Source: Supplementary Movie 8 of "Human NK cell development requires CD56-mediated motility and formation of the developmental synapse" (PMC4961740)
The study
The authors grow human NK cells in vitro from CD34+ blood precursors on EL08.1D2, a mouse stromal cell line that supports NK development. They use live confocal imaging to study how developing NK cells contact and move on these stromal cells, and test what the surface protein CD56 (NCAM-140) does in this.

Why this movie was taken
It is the treated half of a pair. CD34+ precursors were differentiated for 21 days with anti-CD56 blocking antibody present from the start; the companion, Movie 7, used mouse IgG as control. Cells were then moved to fresh EL08.1D2 stroma for 4 h, without cytokines, before imaging. Single panel: red is CD56, shown over a greyscale transmitted-light image. The paper does not label individual unstained cells in the frame. Printed clock runs from 00:00 to 30:00 (min:s), 61 frames, 30 s apart. No scale bar in the frames.

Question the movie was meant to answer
How does an NK cell that developed with anti-CD56 blocking antibody behave and move on stromal cells over 30 min?

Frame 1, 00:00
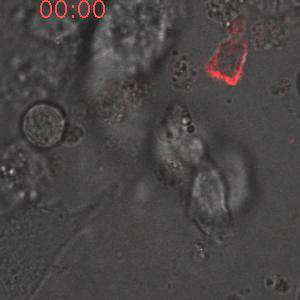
Human NK cells mature from CD34+ precursors while in contact with stromal cells, which provide adhesion ligands, developmental signals and a surface to crawl on. From other work, developing NK cells become more motile as they mature, with actin pushing out a front and myosin retracting the rear. CD56, the 140-kDa form of NCAM, is an adhesion molecule that appears on the surface as the cells mature, and it could link this contact to the cytoskeleton. This cell's culture had CD56 blocked for 21 days, so the film asks whether it can still grip, polarise and crawl on fresh stroma.

One cell is clearly CD56-positive, so the treatment did not prevent CD56 expression here. CD56 outlines its membrane around a dim interior and is strongest along the broad, angular end. The opposite end narrows to a fainter knob touching granular material, probably stroma or debris. The cell is therefore asymmetric rather than rounded, but one frame cannot tell a leading edge from a uropod or an anchored tail. The bright edge could be concentrated CD56 or folded membrane. Large, granular or spread cells nearby are probably stroma; the smooth round cell lacks detectable CD56 and its identity is uncertain.

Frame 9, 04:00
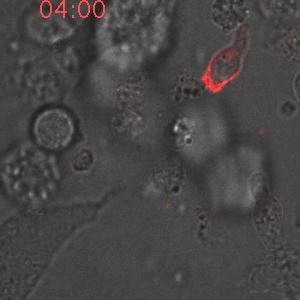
The CD56-positive cell remodels its cortex but barely travels. Its tail first draws in, leaving only a short, faint stub by 01:00–01:30, then lengthens again by 02:00 along the flank of the same granular neighbour. By 04:00 the body has gone from angular to a teardrop only slightly longer than at the start, and the broad end has pushed out a little. The cell is therefore cycling between compact and stretched more than translocating. Its tail stays in contact with the neighbour but slides along it, which fits loose adhesion or incomplete rear retraction better than a fixed anchor, although part of the tail may have left focus. The broad edge repeatedly turns blunt, rounded or pointed, probably through actin-driven protrusion and myosin contraction, so it can still deform. CD56 stays strongest there, so this polarity is stable, although folded membrane could add to the signal. This favours the broad end as the protrusive front, without proving it.

A cell without clear CD56 stretches into a long, narrow body by 02:00, then apparently moves away past its neighbours and flattens. Focus shifts make its path uncertain, and it may not be NK-lineage, but crawling seems possible on this substrate. The smooth round cell remains round.

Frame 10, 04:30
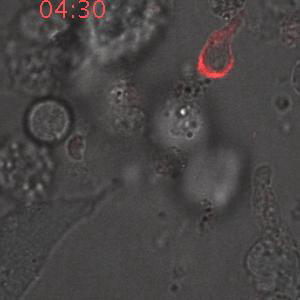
The CD56-positive cell relaxes its broad end without advancing. In 30 s the angular corner is drawn in and the end becomes a smooth, rounded dome, while the tail narrows and bends but stays beside the same granular neighbour. The field and focus shift together here, so most of the cell's apparent displacement is not migration; against its neighbours, the broad end holds or pulls back slightly. Probably the local actin protrusion collapsed and cortical tension rounded the edge before it could grip the stroma. This weakens the earlier reading of the broad end as a productive front.

CD56 now forms a broad crescent around the dome. Its persistence after the corner smooths out favours real enrichment over a single membrane fold, though fine folds or the focus change could contribute.

An elongated cell without clear CD56 is sharper at the right side of the field, but refocusing prevents calling this new stretching.

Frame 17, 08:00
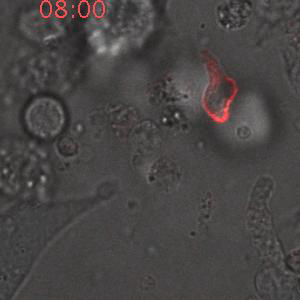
The CD56-positive cell frees its tail and crawls, the first clear net displacement in this film. Until 05:30 the broad end reshapes with little gain. By 06:00 it splits into two lobes and the lower one pushes forward. By 07:00 the tail has left its granular neighbour and swung to the other side of the body. The broad end then advances again, and at 08:00 the whole cell lies roughly half a body length or more from its start, relative to the smooth round cell and stroma. Rear adhesion was therefore probably the brake: competing actin protrusions set a direction, and myosin-driven retraction helped release the tail.

CD56 stays brightest along the advancing edge, so my 04:30 doubt about this end as a productive front was premature. Developing under CD56 blockade did not abolish motility in this cell, though the movement is halting; without the control, impairment cannot be judged.

The blurred cell overlapping the front is at another focal height, so contact is unproven.

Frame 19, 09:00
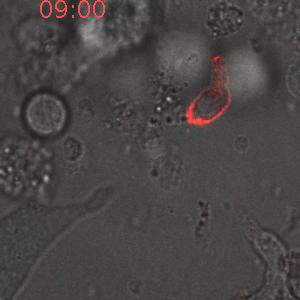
The CD56-positive cell steers more than it travels. At 08:30 it pushes out a knobby lobe, pinched off from the body by a slight neck, on the side facing a patch of dark granules, away from the granular neighbour its tail has left. By 09:00 the body has followed and the lobe has merged into a smooth oval whose front now points at those granules, while the tail tip has shifted much less. The lobe was probably an actin-driven protrusion or a pressure-driven bleb that the cortex then reorganised around; its shape alone cannot separate these.

CD56 is brightest in the lobe and then along the new front, so its enrichment keeps to the leading side through a turn. A brighter spot also appears at the tail tip, perhaps bunched membrane or a remaining adhesion. The front abuts the dark granules, but adhesion to them is unproven.

The out-of-focus cell drifts from the front to beside the tail, so it was not firmly bound to the front. An elongated cell without clear CD56 draws in its narrow, granular end; its other end runs out of the field, so this could be rear retraction in a moving cell rather than overall shortening.

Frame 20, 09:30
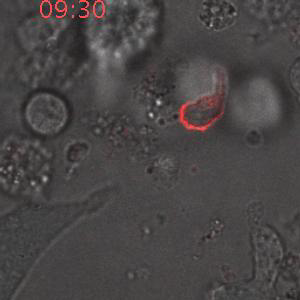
The CD56-positive cell broadens its front and swings its body forward around a bent neck, gaining about a quarter of a body length in 30 s. The pointed leading corner becomes a blunt, rounded edge as the body turns more crosswise to the tail. The gain holds against the smooth round cell, which stays put, so it is real movement rather than field drift. The dark granules beside the front shift with it; the cell could be pushing or gripping them, but other structures also shift as focus changes, so neither is established. Probably actin protrusion is now spread along the edge rather than focused at one corner, while the rear has yet to retract fully.

CD56 remains strongest around this reshaped front, supporting stable polarity. The tail fades and loses its bright tip, so the possible tail adhesion I raised at 09:00 gains no support; the tail may simply have left the focal plane.

The two blurred cells drift together past the tail, consistent with loose cells above the stroma rather than firm partners.

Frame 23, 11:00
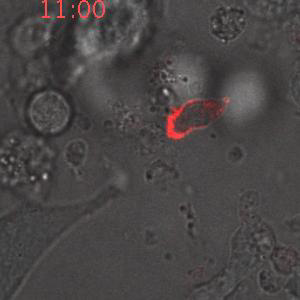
The CD56-positive cell swings its rear into line and crawls forward, completing the turn begun at 09:00. Its bent tail sweeps round behind the body by 10:30, and at 11:00 still ends in a taper with a small knob, about as far from the body centre as before. The front meanwhile gains about a third of a body length relative to the smooth round cell, so the body re-elongates in its new direction. Actin-driven protrusion therefore probably leads this step, while the rear is realigned more than retracted.

CD56 thickens into a broad band at the leading edge. That could be true enrichment, or ruffled or obliquely viewed membrane stacking the signal.

By 11:00 the front slides past the dark granules, which shift the opposite way, so the pushing I suggested at 09:30 now looks unlikely. The tail tip brightens again at 10:00, so its earlier fading was probably loss of focus; its sweep argues against a fixed anchor there.

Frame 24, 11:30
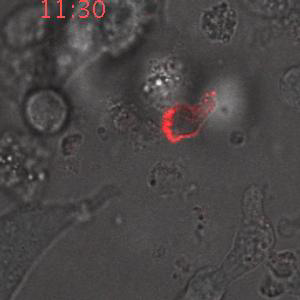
The CD56-positive cell pauses at its front and reshapes, while its rear partly catches up. Relative to the smooth round cell, its front gains almost nothing, but it widens into a flatter edge while the body behind it rounds up. The rear draws closer and narrows into a thick, bent tail set off by a neck. Probably actin protrusion has spread sideways along the front while myosin-driven tension constricts the rear, giving a uropod-like shape typical of crawling lymphocytes. A focal shift here may exaggerate the change in the tail.

CD56 still forms a broad band at the front, so polarity outlasts the pause. The band's uneven texture would fit ruffled membrane, but does not prove it. CD56 is also speckled in the tail, perhaps in folded membrane or vesicles.

A granular cell now sharpens beside the front, but shared adhesion is unproven.

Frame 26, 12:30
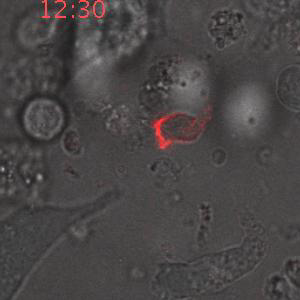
The CD56-positive cell restarts its front while its rear stays put, so it stretches rather than takes a full step. At 12:00 the broad edge has narrowed to a blunt nub set off by a shoulder; by 12:30 it splays into two corners with a shallow hollow between them. Relative to the smooth round cell, the front gains only a small fraction of a body length and the tail tip hardly shifts. Probably two actin-rich protrusions compete, as before the 08:00 step, while the rear has yet to contract or release.

CD56 is brightest along this edge and in both corners, so its enrichment follows protrusions as they remodel, though folded membrane may add. The tail stays put as a blurred neighbour drifts away, so that neighbour is unlikely to hold it.

The elongated cell without clear CD56 moves more decisively: its smooth, broad end swings and advances while its narrow, granular end draws in, consistent with coordinated crawling. Its lineage remains unknown, so it is no control.

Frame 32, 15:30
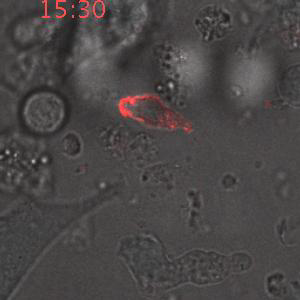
The CD56-positive cell resolves its stalled, stretched state and makes another net step. By 13:00 the hollow between its two front corners fills into one broad edge, so the corners were probably parts of a single ruffling protrusion rather than the competitors I suggested at 12:30. The body then rounds and elongates in turn with uneven gain, and advances most clearly after 15:00 as the front narrows. Overall, the front gains over half a body length relative to the stroma; the rear follows by less, so the cell ends longer. Actin protrusion probably still outpaces myosin-driven rear retraction.

CD56 stays strongest at the front, while its speckling in the tail becomes clearer, consistent with folded rear membrane or vesicles. The tail swings to the other side of the body, again arguing against a fixed anchor.

The elongated cell without clear CD56 splits its broad front into lobes, then forms one wide front, advancing as its granular rear rounds into a knob.

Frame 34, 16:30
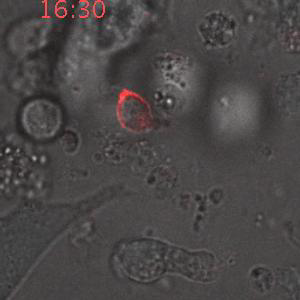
The CD56-positive cell mainly draws in its rear, partly paying back the stretch built up by 15:30, and then turns its front. By 16:00 the front gains slightly relative to the smooth round cell while the tail shortens and thickens. By 16:30 that small gain is lost, the body is a compact oval, and a pointed corner rises from one side of the old front. Myosin-driven contraction probably pulls the rear in while actin protrusion refocuses at this corner, so the cell reorients with little net forward travel. A dark, CD56-poor stub remains behind the body; it may be tail outside the CD56 focal plane, so retraction could be overestimated.

CD56 is brightest at the new corner and weaker along the former front, so its enrichment again follows repolarisation, although folded membrane could contribute.

The elongated cell without clear CD56 also shortens: its broad front rounds up with little advance, and its rear knob is drawn in or lost from focus.

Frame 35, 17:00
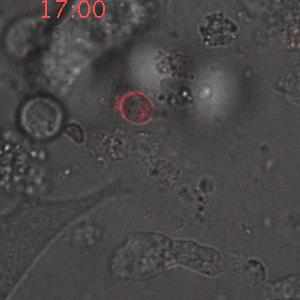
[clock 17:00] The CD56-positive cell loses its new corner and rounds up, so the repolarisation I described at 16:30 did not become a step. The corner collapses within 30 s, the outline becomes nearly circular, and the body hardly moves relative to the smooth round cell. Probably actin protrusion failed to hold at the corner and cortical tension rounded the cell. Focus also shifts here, so a different optical slice could exaggerate the rounding or hide a protrusion or tail.

CD56 now forms a dimmer, more even ring, only modestly stronger on the former corner's side, where a small fuzzy bulge remains. The bright corner was therefore transient, consistent with folded membrane as much as true enrichment. CD56 speckling persists inside the opposite side, perhaps vesicles or folded rear membrane, hinting that some polarity survives.

The elongated cell without clear CD56 bends at its waist and its broad end becomes more irregular, with little net travel.

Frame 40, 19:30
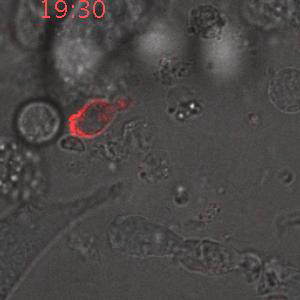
The CD56-positive cell repolarises and makes another sustained run, about one smooth-round-cell diameter in two and a half minutes, at a pace similar to its 07:00–11:30 movement. By 17:30 it is elongated, with a blunt front on the side where the fuzzy bulge remained and a tail reaching beyond the earlier round outline. The 17:00 rounding was therefore probably exaggerated by the focal slice, and the corner's loss did not end polarity. The front splits into two corners at 18:00, becomes one edge by 18:30, then keeps advancing toward the smooth round cell. The tail follows, so actin protrusion and myosin-driven retraction are probably well coupled here, despite developing under blockade.

CD56 stays strongest at the front throughout, with speckling toward the rear and a necked, uropod-like knob at 19:30. The front now abuts a small oval body, but adhesion is unproven.

The elongated cell without clear CD56 forks its front, retracts one lobe and keeps the other, which swings back into line with little net travel.

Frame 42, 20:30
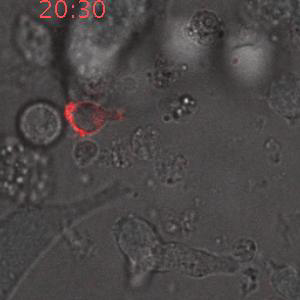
[clock 20:30] The CD56-positive cell's run stalls as it reaches the smooth round cell: its front spreads and starts to turn while its rear catches up. By 20:00 the front closes most of the gap and flattens into a broad edge with two corners, apparently abutting the round cell, while the tail tip hardly moves. By 20:30 a narrow gap reopens, the body rounds, and the tail draws in and aligns behind it. This order suggests actin-driven protrusion first, then myosin-driven rear contraction. The upper corner now leads past the round cell, so the cell may be steering around an obstacle, though spontaneous turning is equally possible.

CD56 is brightest in that corner, with a smaller accumulation at the lower one; speckling persists in the rear and tail. The small oval body rounds up and separates, so firm adhesion to it now looks unlikely.

The elongated cell without clear CD56 bends sharply and splits its broad end again, one lobe extending out of focus, without clear advance.

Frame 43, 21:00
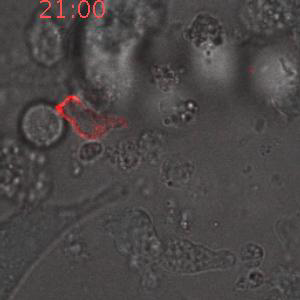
The CD56-positive cell extends its front along the smooth round cell's flank, but its body stays where it is. Within 30 s its rounded body stretches into an oblong with a squared front, and the cell becomes about a quarter longer, while the body centre shifts by less than a tenth of a body length. The tail tip barely moves, so the neck now bends between the old and new axes. Actin protrusion has probably refocused at the upper corner, with myosin-driven rear retraction lagging again. The lobe enters the space between the round cell and a blurred granular cell on its other side, so steering around an obstacle is plausible, although one extension cannot exclude chance.

CD56 is brightest across the new front, especially where one corner meets the round cell's edge. That could be contact enrichment, but the free corner is bright too, so front polarity or ruffled membrane suffices. The rear stays speckled.

The elongated cell without clear CD56 blurs at its broad end as focus shifts, so its advance cannot be judged.

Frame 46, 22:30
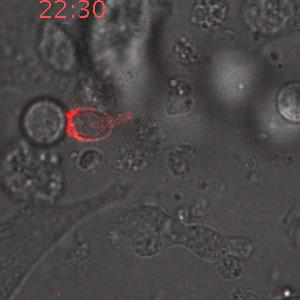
The CD56-positive cell withdraws its extension along the flank and faces the smooth round cell again. By 21:30 a second lobe has spread from its lower side, leaving a concave front between two corners and a straight tail behind. By 22:00 the upper lobe has been withdrawn into a rounded body, and by 22:30 the cell is an oval with a blunt front and narrow tail on one axis. Relative to the round cell, neither end gains ground. Probably competing actin protrusions merged into one front while cortical tension recentred the body; an obstacle could cause this stall, but so could spontaneous repolarisation.

CD56 follows both lobes, then thickens along the blunt front almost abutting the round cell. This could be contact enrichment, but front polarity or ruffling is enough, and adhesion is unproven.

The elongated cell without clear CD56 rounds its broad end and pinches its waist by 22:00, then widens it, with little clear travel.

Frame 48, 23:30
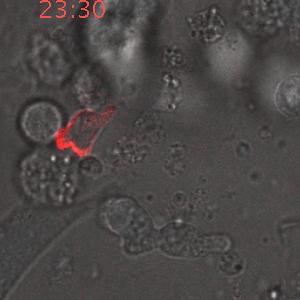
The CD56-positive cell now probes the smooth round cell's other flank. By 23:00 its blunt front tilts and extends at the lower corner; by 23:30 it pushes out two corners with a hollow between them, one at the round cell's lower edge and the other beside the small oval body. The front gains roughly a third to half a body length, and the tail swings into line, but the body centre moves only about a quarter of a body length, so this is again more extension than travel. Probably actin protrusion refocused on the lower side while myosin-driven contraction brought up part of the rear. Trying one flank and then the other strengthens the obstacle reading, though spontaneous turning remains possible.

CD56 concentrates in the lower corner first, then in both, strongest beside the round cell. The free side of the front is also bright, so contact enrichment is not needed. The granular cell below shifts closer, so the narrowing gap is not all migration.

The elongated cell without clear CD56 rounds its irregular broad end into a dome, tightens its waist and draws its rear past a granular neighbour, suggesting modest travel.

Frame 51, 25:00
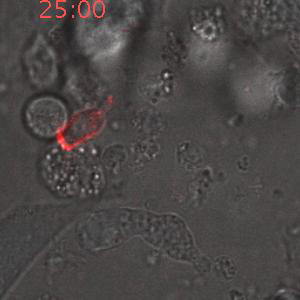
The CD56-positive cell does not carry its new extension through: its front regroups and stalls in the narrowing gap between the smooth round cell and the granular cell. By 24:00 it withdraws from the round cell and its two corners give way to one tip pointing at the granular cell. By 24:30 the front swings back against the round cell, and by 25:00 it is a blunt edge with almost no net gain. The granular cell meanwhile moves by about half a smooth-round-cell diameter to lie beneath the front, so much of the crowding comes from the neighbour rather than from migration. Probably actin protrusion keeps searching without passing the obstacles, while cortical tension compacts the body, leaving a thin neck and tail knob.

CD56 stays brightest at the tip even when clear of the round cell, so that contact is not needed for its enrichment. Contact with the granular cell remains possible.

The elongated cell without clear CD56 spreads a broad front, loses its waist and draws its rear forward: a clear crawling step.

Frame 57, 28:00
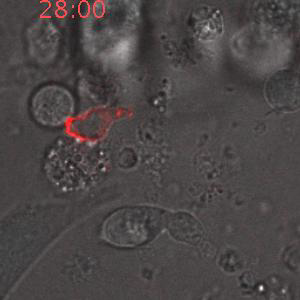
The CD56-positive cell stays stalled between the smooth round cell and the granular cell, cycling through shapes without net advance. Measured against the spread stromal edge, its body even falls back by about a quarter of a body length. The smooth round cell also shifts along its flank by roughly a third of its own diameter, so this neighbour is loose enough to move and is not a fixed barrier. The CD56-positive cell is compact at 25:30 and oblong by 26:00. By 26:30 its front swings clear of the round cell to overlap the granular cell's edge, where it remains to 27:30. By 28:00 the front is again a blunt nub at the round cell's lower edge. The rear ends as a thin, beaded tail, so the cell stretches rather than translocates, although focus affects how much tail shows. Probably actin protrusion keeps probing either side while myosin-driven rear retraction lags; adhesion, crowding or loss of a stable direction could each hold the cell here.

CD56 follows the front between neighbours, again favouring polarity over contact enrichment. A brief accumulation at a rear corner at 26:00 does not become a new front.

The elongated cell without clear CD56 pinches its waist, then draws its broad front back into a dome, undoing some of its 25:00 step.

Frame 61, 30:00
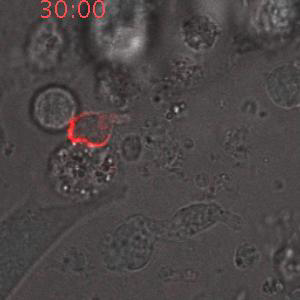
[clock 30:00] The CD56-positive cell ends the film still stalled between the smooth round cell and the granular cell, probing without a net step. By 28:30 it pushes a narrow lobe over the granular cell's edge; by 29:00 that lobe has merged into a broad front, which swings back to the round cell by 29:30. The tail stays roughly in place, so actin protrusion probably keeps redirecting while rear retraction lags; adhesion or physical blockage could hold it.

CD56 is strongest in the lobe while dimmer beside the round cell, then along the front and the edge facing the granular cell, so contact enrichment there remains possible. The tail's CD56 fades by 30:00, perhaps out of focus.

The elongated cell without clear CD56 bends sharply, then pivots into a dumbbell with little net travel.

Overall, this CD56-positive cell polarises and crawls in bursts despite blockade; judging impairment requires Movie 7 and more cells.

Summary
NK precursors mature in contact with stroma, and migrating lymphocytes generally couple actin-driven front protrusion to myosin-driven rear retraction. Here one CD56-positive cell crawls in bursts, covering roughly four smooth-round-cell diameters, nearly all of it between 05:30 and 20:00. Until about 05:30 it mainly reshapes, its tail beside a granular neighbour. By 07:00 the tail is free, and by 08:00 the cell has clearly moved. It turns at 09:00 and keeps moving to 11:30, slows, makes its fastest gain from 14:30 to 16:00 (about half a smooth-round-cell diameter per minute), then compacts at 16:30–17:00. A further run, 17:00–20:00, ends as it reaches the smooth round cell. From then on it probes both flanks and ends between that cell and a granular one, with only about a third of a diameter of net movement against the stroma in ten minutes. Front advance often precedes tail retraction, so rear release may limit many steps. CD56 is usually strongest at the leading edge, within 60 degrees of the direction opposite the tail in about three quarters of frames; it follows the front through turns, and is dimmer and more even at 17:00. Actin, myosin and adhesion were not labelled.

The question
This movie answers the question partly. One CD56-positive cell from the blocked culture can polarise, free its tail, turn and crawl: compare 00:00, 09:30, 16:30 and 19:30. Its movement is halting, with little net advance before 05:30 and a long stall from 20:00 to 30:00, when it repeatedly redirects its front. Blockade therefore did not abolish motility in this cell. The single control cell in Movie 7 protrudes and retracts processes but ends its 30 minutes close to where it began, so this pair alone does not show that blockade slows movement; the treated cell shown here travels farther. One cell each cannot give the effect of blockade, which needs many tracked cells. The late stall could reflect neighbours rather than treatment. Visible CD56 does not show how completely its function was blocked, or whether blockade persisted during imaging. Focus shifts and the missing scale bar also limit speed measurements.

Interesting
1. CD56 usually concentrates at the active front, even when that front is clear of the round cell (24:00) or of any obvious neighbour (18:00). It may be recruited with protrusion rather than by cell contact. In the control cell of Movie 7 the brightest CD56 instead stays on the side touching a neighbour while thin processes come and go on the other side, so contact could fix its position when a cell is held. I am fairly sure of the pattern, but not of enrichment, since ruffles or antibody-induced clustering could contribute. Compare CD56 with a neutral membrane dye and F-actin, using non-crosslinking Fab labels.

2. The cell stalls near two neighbours and tries both flanks (20:30–30:00). It may be crowded, held by adhesion or spontaneously repolarising. Both neighbours themselves move against the stroma after about 23:30, so neither is a fixed wall. Obstruction is plausible, with low to moderate confidence. Test it with inert micropillars, with and without adhesion ligands, and three-dimensional imaging.

3. CD56 speckles recur in the rear and tail (11:30, 15:30, 19:30). They could be endocytosed CD56 returning to the front, or folded membrane. I am confident of the speckling but unsure of its nature. Surface-quenched or pH-sensitive CD56 labels, endosome markers and photoactivation could separate these.

